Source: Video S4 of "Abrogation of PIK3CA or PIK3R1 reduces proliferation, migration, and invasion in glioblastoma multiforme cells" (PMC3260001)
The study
The authors use lentiviral shRNA to knock down PIK3CA (catalytic subunit p110α) or PIK3R1 (regulatory subunit p85α) of class IA PI3K, singly or together, in human cancer cell lines, and test growth, migration and invasion.

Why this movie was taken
It belongs to a set of migration assays of SKMG26 human glioblastoma cells plated on fibronectin. The set covers parental cells, empty-vector (pLKO.1) control, PIK3CA shRNA, two PIK3R1 shRNAs, and the combined knockdown. If this is Video S4, the cells carry PIK3R1 shRNA 1; the treatment should be taken as uncertain. Single panel, unstained cells in transmitted light, grey. Coloured dots and lines were added by manual tracking in ImageJ; they mark followed cells and their paths and are not fluorescent reporters. Cells were imaged every 5 min for 24 h, starting 48 h after plating; the file has about 144 frames, so its exact time span is unsure. No clock or scale bar.

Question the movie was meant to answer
How, how far and how fast do individual cells move on fibronectin under this condition?

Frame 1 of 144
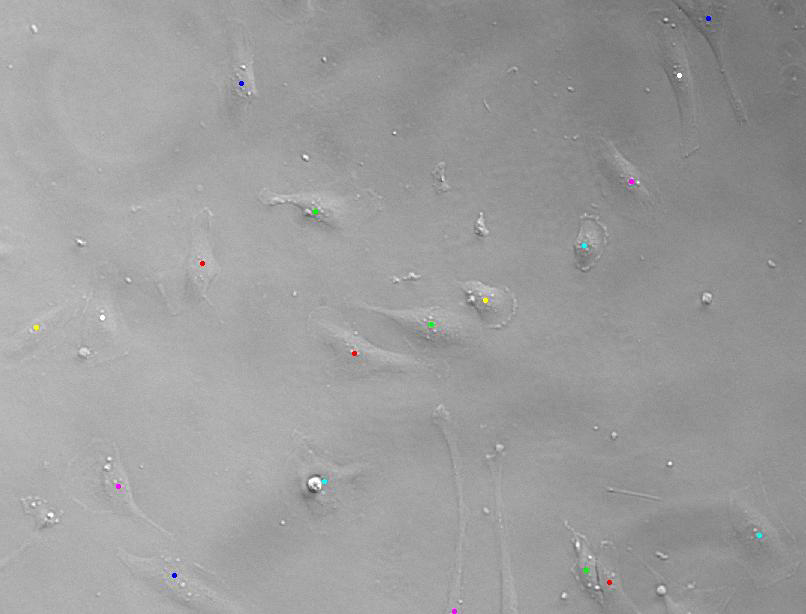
These glioblastoma cells sit sparsely on fibronectin, mostly out of contact, so each must generate its own polarity and traction. In adherent cells generally, integrins such as α5β1 bind fibronectin and, together with growth factor receptors, recruit class IA PI3K. Its p85α subunit docks on phosphotyrosines, and both stabilises and restrains the catalytic p110α. The PIP3 it makes helps activate Rac and Arp2/3-driven actin at the leading edge, while myosin II contraction pulls in the rear. The experiment asks how far and how fast cells travel when this enzyme is perturbed; here p85α may be depleted, but the treatment is uncertain.

Two days after plating, the cells are well spread and already differ in shape. Most are spindles with long tapered processes, two of them extremely drawn out near the lower edge, as expected where adhesions hold while the body stretches or a tail retracts slowly. Two compact cells near the centre instead carry a broad, crescent-shaped rim along one side, with the granular cell body opposite, suggesting a lamellipodium and a front–rear axis. Phase-bright granules cluster around many cell centres, probably perinuclear vesicles. A single frame shows polarity, not movement, so direction and speed remain predictions.

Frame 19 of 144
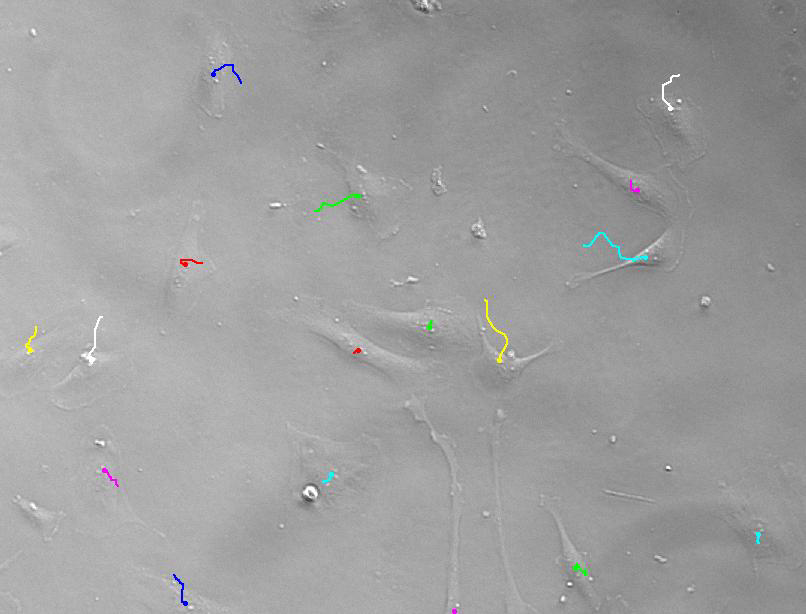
The two compact cells have migrated, broadly confirming the front–rear axis their crescent rims suggested. As each lamella advanced, its rear stayed attached and was drawn into a thin tail. Rac-driven actin assembly probably pushed the front faster than the rear adhesions let go. The cell beside the central pair then turned: from about frame 13 its lamella swung round to face away from the pair, and by the end two tapered arms trail on either side of that faint, broad sheet. The arms therefore look like edges left behind as the front turned, not competing fronts. The other zigzagged before heading outward, its tail still lengthening.

The upper-left-of-centre spindle shows rear release: it crept, then advanced sharply between frames 10 and 13 as its tail gave way, apparently leaving a fragment on the fibronectin. Myosin II tension probably outpaced adhesion disassembly.

The central spindle pair barely moved despite being well spread, perhaps because opposing ends balance traction. So motility varies widely within one population, and whatever the treatment, some cells still polarise and protrude; whether it alters speed needs the control movies.

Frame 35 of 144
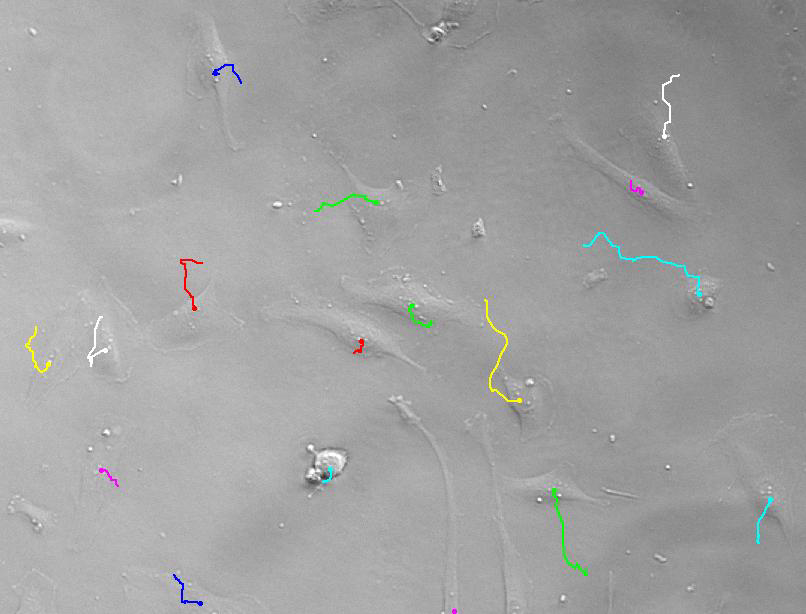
Tail release now decides how far several cells travel. The right-hand cell of the former compact pair kept advancing while its long tail thinned to a thread, still continuous at frame 30. It parted between frames 30 and 32, and the cell at once sprang into a compact, granular body, so recoil is the simplest reading; stress cannot be excluded. The severed strip had outlasted the tether, so its adhesions apparently held under myosin II tension. It then shrank along its own length into a small fragment by frame 35, suggesting that it keeps some contractility.

Its partner pulled in both trailing arms, spread the lamella ahead of them, then turned again.

The lower-right spindle broadened its distal tip before its body moved rapidly toward it between frames 22 and 25, then stalled and stretched sideways. Front protrusion followed by body translocation fits, with polarity later lost or split. The central pair still barely moved.

Between frames 33 and 35, the spread cell below that pair abruptly rounded up. Mitotic entry, detachment or death are all possible; division or re-spreading would distinguish them.

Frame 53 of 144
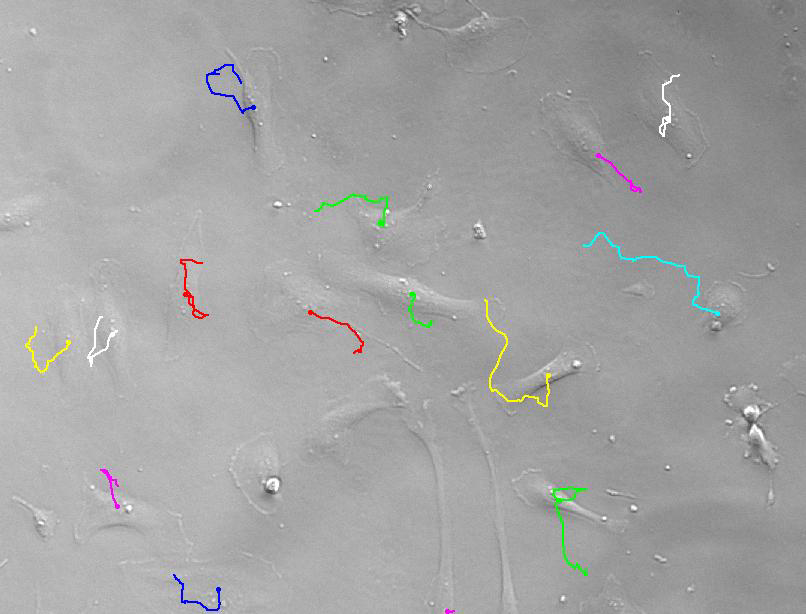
Division now joins migration. The rounded cell below the central pair was in mitosis: it had split into two lobes by frame 37, and by frame 41 two daughters were re-spreading. In dividing cells generally, adhesions are dismantled for rounding and rebuilt afterwards. Here the daughters moved apart, one crossing quickly on a broad lamella until it met a neighbour's long process. The lower-right spread cell rounded by frame 50 and is now a blebbing dumbbell, in cytokinesis. So proliferation continues under this treatment.

Apparently static cells can also break symmetry. One of the central pair moved off, drawing out a long tail, while its partner stayed. The upper-right spindle, stalled until about frame 47, then widened one end and moved toward it as the opposite end retracted, as if balanced traction had tipped toward one Rac-driven front.

The compacted right-hand cell has re-spread, so it was not dying. More striking, the tail fragment it shed has flattened, spread a miniature lamella and moved about two rounded-cell diameters since frame 37. It probably lacks a nucleus; in other cells the nucleus may likewise be dispensable for polarisation and migration on flat surfaces (PMC7500557).

The upper-left cell reversed course, so its path loops and net displacement understates its motility.

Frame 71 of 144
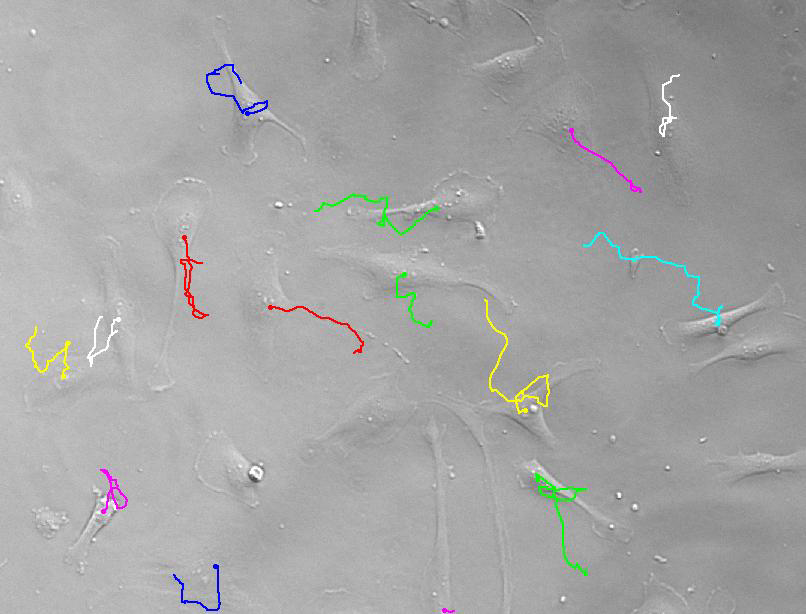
The lower-right cell has completed cytokinesis: by frame 56 two flattened daughters had re-spread, and by frame 71 both were spindles, one beside the formerly compact right-hand cell. That neighbour also elongated but hardly travelled, so spreading and translocation are separable. A cell at the top edge rounded around frames 59–62 and showed a second lobe, cut by the edge of the field, at frame 63. The lobe within the field then re-spread as a flat cell, so this was very probably another division.

Persistence depends on keeping one front. The cell above the central pair went from several arms to one broad lamella with a trailing tail, then advanced quickly; the left-hand cell did likewise, ending its back-and-forth path. Rac activity and actin assembly probably became concentrated at one end. In contrast, the cell right of centre compacted, reversed, then extended several arms, and the upper-left cell became three-pronged; both gained little distance, as competing protrusions would predict.

The departing central cell left part of its tail on the fibronectin, a second case of adhesions outlasting the tether. The earlier severed fragment is still crawling, now with one ruffled end and a narrow tail.

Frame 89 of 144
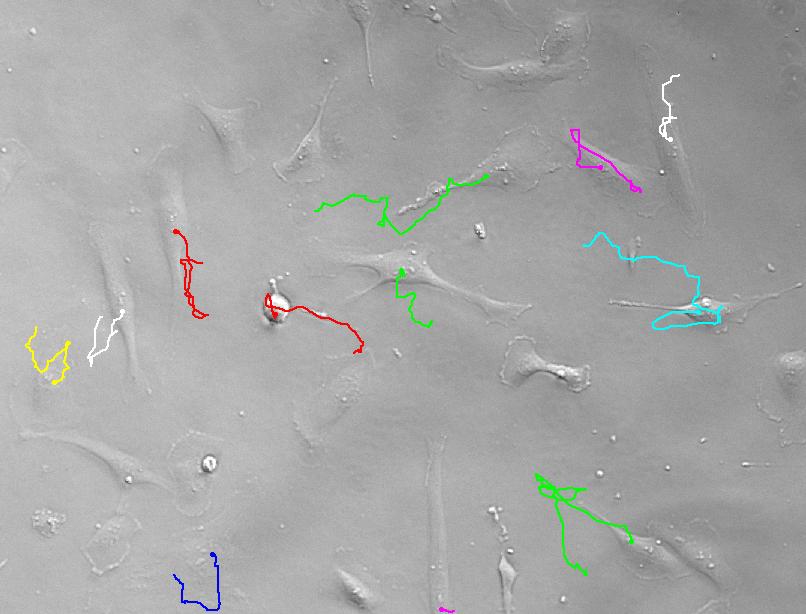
Mitosis now interrupts migration in several cells. The upper-left and lower-left cells had rounded by frame 74 and formed two re-spreading daughters by frame 80. The upper-left cell cleaved so that its daughters lie on either side of the line of its beaded retraction fibres, across its former long axis. The cell right of centre first elongated, rounded by frame 82 and split at 84; by frame 89 its two lobes carry opposing lamellae, still joined by a bridge. The daughters probably rebuild integrin adhesions and polarise away from each other as they pull apart. The departed central cell has just rounded too, with remnants beside it, so it is probably entering mitosis. I earlier blamed the upper-left cell's poor progress on competing arms, but approaching division may have contributed.

Among cells between divisions, the far-right spindle advanced behind a lamella until about frame 86, then its body snapped back, leaving a thin process. Its opposite process stayed anchored, so stored tension probably won when the front lost grip. One extremely long process at the lower edge also collapsed, leaving beaded fragments. The lower-right cell moved quickly until it reached a neighbour.

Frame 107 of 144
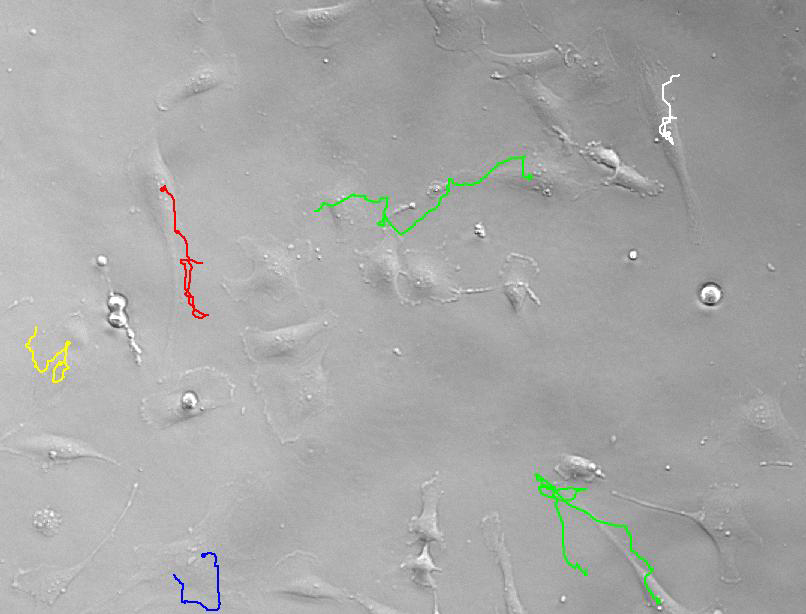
A wave of mitoses now dominates. Both original central cells divided: the departed one had two flat daughters by frame 98, and its stay-at-home partner narrowed, rounded by frame 101, split by 103 and is re-spreading. The upper-right spindle, the lower-edge cell and a top-edge cell followed the same course, and the left spindle is splitting now. Several rounding cells left thin, beaded retraction fibres on the fibronectin. The stay-at-home, lower-edge, left and upper-right cells divided along their former long axis. In other adherent cells, retraction fibres help position the spindle (PMC7614879), so the same is probably at work here. It is not strict, however: the top-edge cell's daughters lay oblique to its fibres, and the upper-left cell had earlier divided across its own.

The far-right cell briefly re-extended a lamella, then rounded by frame 101 and remains a single sphere, longer than its neighbours; delayed mitosis, detachment or death are possible.

The daughters right of centre separated. One put a small lamella across the central cell's leftover fibres by frame 98, and its body followed by 107: front first, then translocation. Tracks end at several divisions, so they miss the daughters' movement. The crawling tail fragment stopped, rounding into a small bright body by frame 93.

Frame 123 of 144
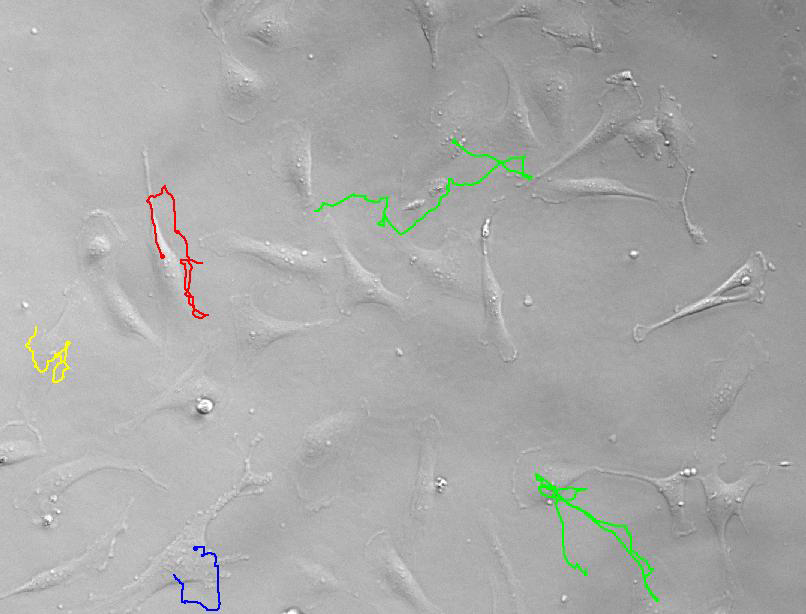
Most of the newly divided cells are now rebuilding polarity. The far-right sphere proves to have been in mitosis: after about eight frames rounded it had two lobes by frame 109, spread a lamella by 112, and its daughters are now slender spindles side by side. The earlier upper-right daughters took up separate axes, whereas the left pair stayed roughly end to end, one with a broad lamella pointing away from its sister.

A spindle farther to the upper right thickened by frame 115, rounded on beaded retraction fibres by 116 and cleaved by 119. Its daughters lie on either side of the fibre axis, so it too divided across its former long axis, as the upper-left cell had. That further weakens my suggestion that fibre tension dictates spindle orientation here.

Migrating cells mainly reversed. The left-hand tracked spindle turned back, its former leading end becoming a thin tail; the upper tracked cell also doubled back; and the lower-right tracked cell retraced its path quickly between frames 112 and 118, returning to the spot where it had lingered until about frame 78. Rac activity probably switched ends while myosin II retracted the old front. Such cells move fast but gain little net distance, so speed and persistence must be judged separately.

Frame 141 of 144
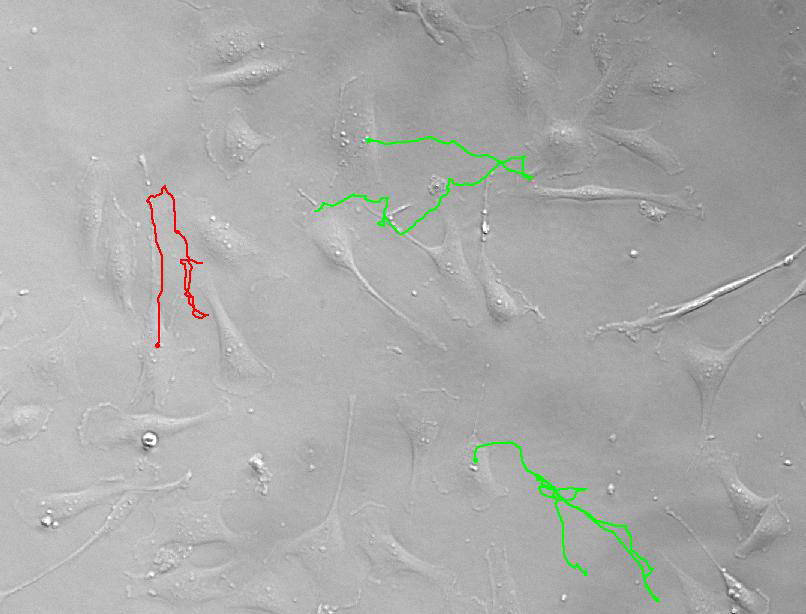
Cells with one stable front now gain ground, while others shift abruptly. The left-hand tracked spindle kept its post-reversal direction, and the upper tracked cell advanced steadily behind a broad lamella, consistent with sustained Rac-driven protrusion at one end. The lower-right tracked cell also escaped its back-and-forth path: the long process linking it to its neighbour parted by about frame 132, then they moved in opposite directions.

The central spindle had fanned out a faint sheet on one side while two arms held it on the other. One arm let go by frame 138; the body narrowed and sprang toward the sheet by 139, drawing the remaining arm into a long thin process. Such speed suggests myosin II recoil after adhesion failure. The cell above it built a lamella and tail, then sprang forward by 141, leaving a strip on the fibronectin.

Division continues. The lower-left branched cell rounded by 126, leaving beaded fibres, and split by 131; its daughters re-spread oblique to those fibres. A tracked cell at the left edge rounded by 130 and split by 133. The lower-right cell had split by 135, its daughters re-spreading by 138. Whatever the treatment, neither polarity nor proliferation is abolished.

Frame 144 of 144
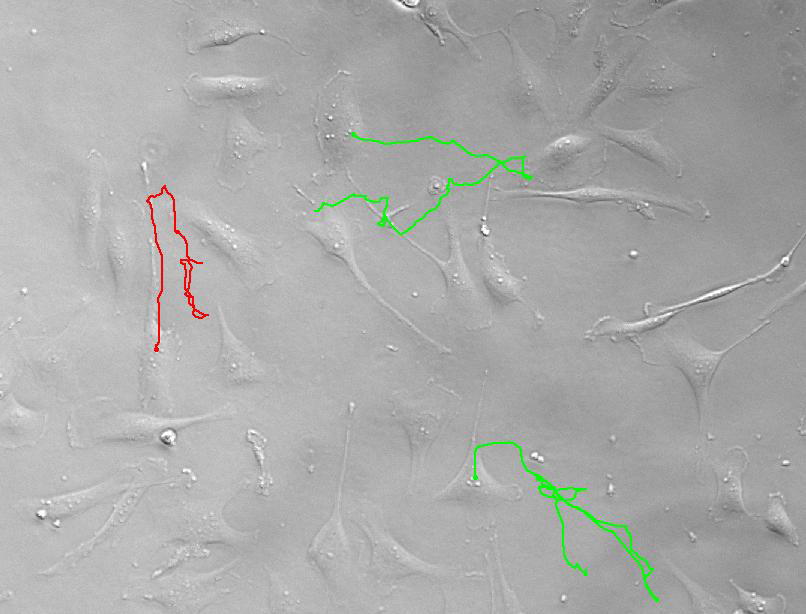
The closing frames separate steady, protrusion-driven migration from sudden release of tension. The upper tracked cell keeps advancing behind its broad rim, and the lower-right tracked cell spreads a wide lamella ahead of a thin tail. This front faces across its earlier path, so actin assembly has probably been redirected by Rac. By contrast, the recoiled central spindle hardly travels; a brief burst followed by a stall fits stored myosin II tension better than a new sustained front.

Rear release continues elsewhere. The spindle at the lower-right edge loses its long tail between frames 141 and 142, leaving fragments, and is re-spreading by 144. The lower-left cell reels in its long process, and the two lower-right neighbours part. The cell right of the upper track pulls up from a flat sheet into a compact body, possibly before mitosis, but the movie ends too soon to tell.

These cells still polarise, protrude and reverse; only the control movies can show whether the uncertain treatment changes their speed or persistence.

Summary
Glioblastoma cells crawl on fibronectin by spreading a lamella, pulling the body forward and releasing the rear. Rac-driven actin and myosin II probably power these steps, but neither is imaged. The frames span about 12 h at 5 min each or 24 h at 10 min. Rounding to cleavage often takes only about three frames (range roughly two to eight), which fits 10 min better.

By frame 35 (3 or 6 h) the two compact cells had migrated along their initial axes, drawing out tails, while the central pair barely moved. Divisions began around frames 35–53 and became frequent from frame 74 to 135 (about 6–11 or 12–22 h). Daughters re-spread within a few frames, repolarised and often separated, leaving the field more crowded. Between divisions, cells reversed, stalled or lost anchorage and recoiled. Late on, three tracked cells regained one front. By frame 144 two kept broad lamellae, and the left-hand cell had travelled far along its reversed course.

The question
The movie answers this partly. It shows clearly how cells move: mostly singly, by lamella extension and tail release, with frequent reversals (frames 19–35, 112–123, 132–144). Distance is only relative, without a scale bar. The three tracks that last to frame 144 cover about 21–36 rounded-cell diameters of path but end only 5–7 diameters from their start, a net displacement of 0.15–0.22 of path length, so these cells are mobile but weakly persistent. Measurable tracks average about 0.13 rounded-cell diameters per frame; if a rounded cell is about 20 µm and a frame 10 min, that is near 16 µm/h, a guess. Fourteen of the 19 marked cells stop being tracked when they round to divide and two leave early at the field edge, so the survivors are a biased sample.

In the study's five other movies, which are also unlabelled, the same measurement gives a graded fall in mean speed along the file order, and this movie is fourth of six. If that order is parental, empty vector and then the knockdowns, these cells are about 20% slower than the empty-vector cells over whole tracks (not a clear difference) and about 35% slower over the first 50 frames (clear), while the last movie, presumably the combined knockdown, is slowest. That fits slower migration after PIK3R1 loss, but treatment, scale and density are unconfirmed and each condition is one field.

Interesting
Tails outlast the cells that made them, and one kept moving. Several processes snapped and left strips or beads on the fibronectin (frames 30–32, 71, 89, 141–142). The first strip shrank into a fragment, spread a miniature lamella, crawled from about frame 37 to 90 and then rounded by 93. It probably lacks a nucleus; in other cells the nucleus may be dispensable for polarity and migration on flat surfaces (PMC7500557). The crawling is clear, the missing nucleus is a guess. A nuclear and an actin label would test it, and paxillin imaging with calpain or FAK inhibition would show whether rear adhesion turnover limits speed.

Some cells retrace routes or cross residues: the lower-right cell doubled back (frames 112–118), and a daughter crossed leftover fibres (98–107). Deposited material or remodelled fibronectin might guide them, but an attached process or chance could too, so confidence is low. Labelled fibronectin and micropatterned residues, scored against randomised paths, would help.

Division axis does not always follow shape. At least four cells divided along their former long axis, but the upper-left cell (frames 76–78) and a right-hand spindle (119–120) divided across it, and a top-edge cell (98) and the lower-left cell (131) obliquely. In other cells, oncogenic Ras–ERK signalling severs retraction fibres by raising contractility and so disturbs division orientation (PMC7614879); the beaded, broken fibres here make that a candidate, and p85α loss another. The observation is fairly sure, the cause unknown. Scoring angles in the control movies, then live tubulin and membrane labels with ROCK inhibition and rescue, could test it.

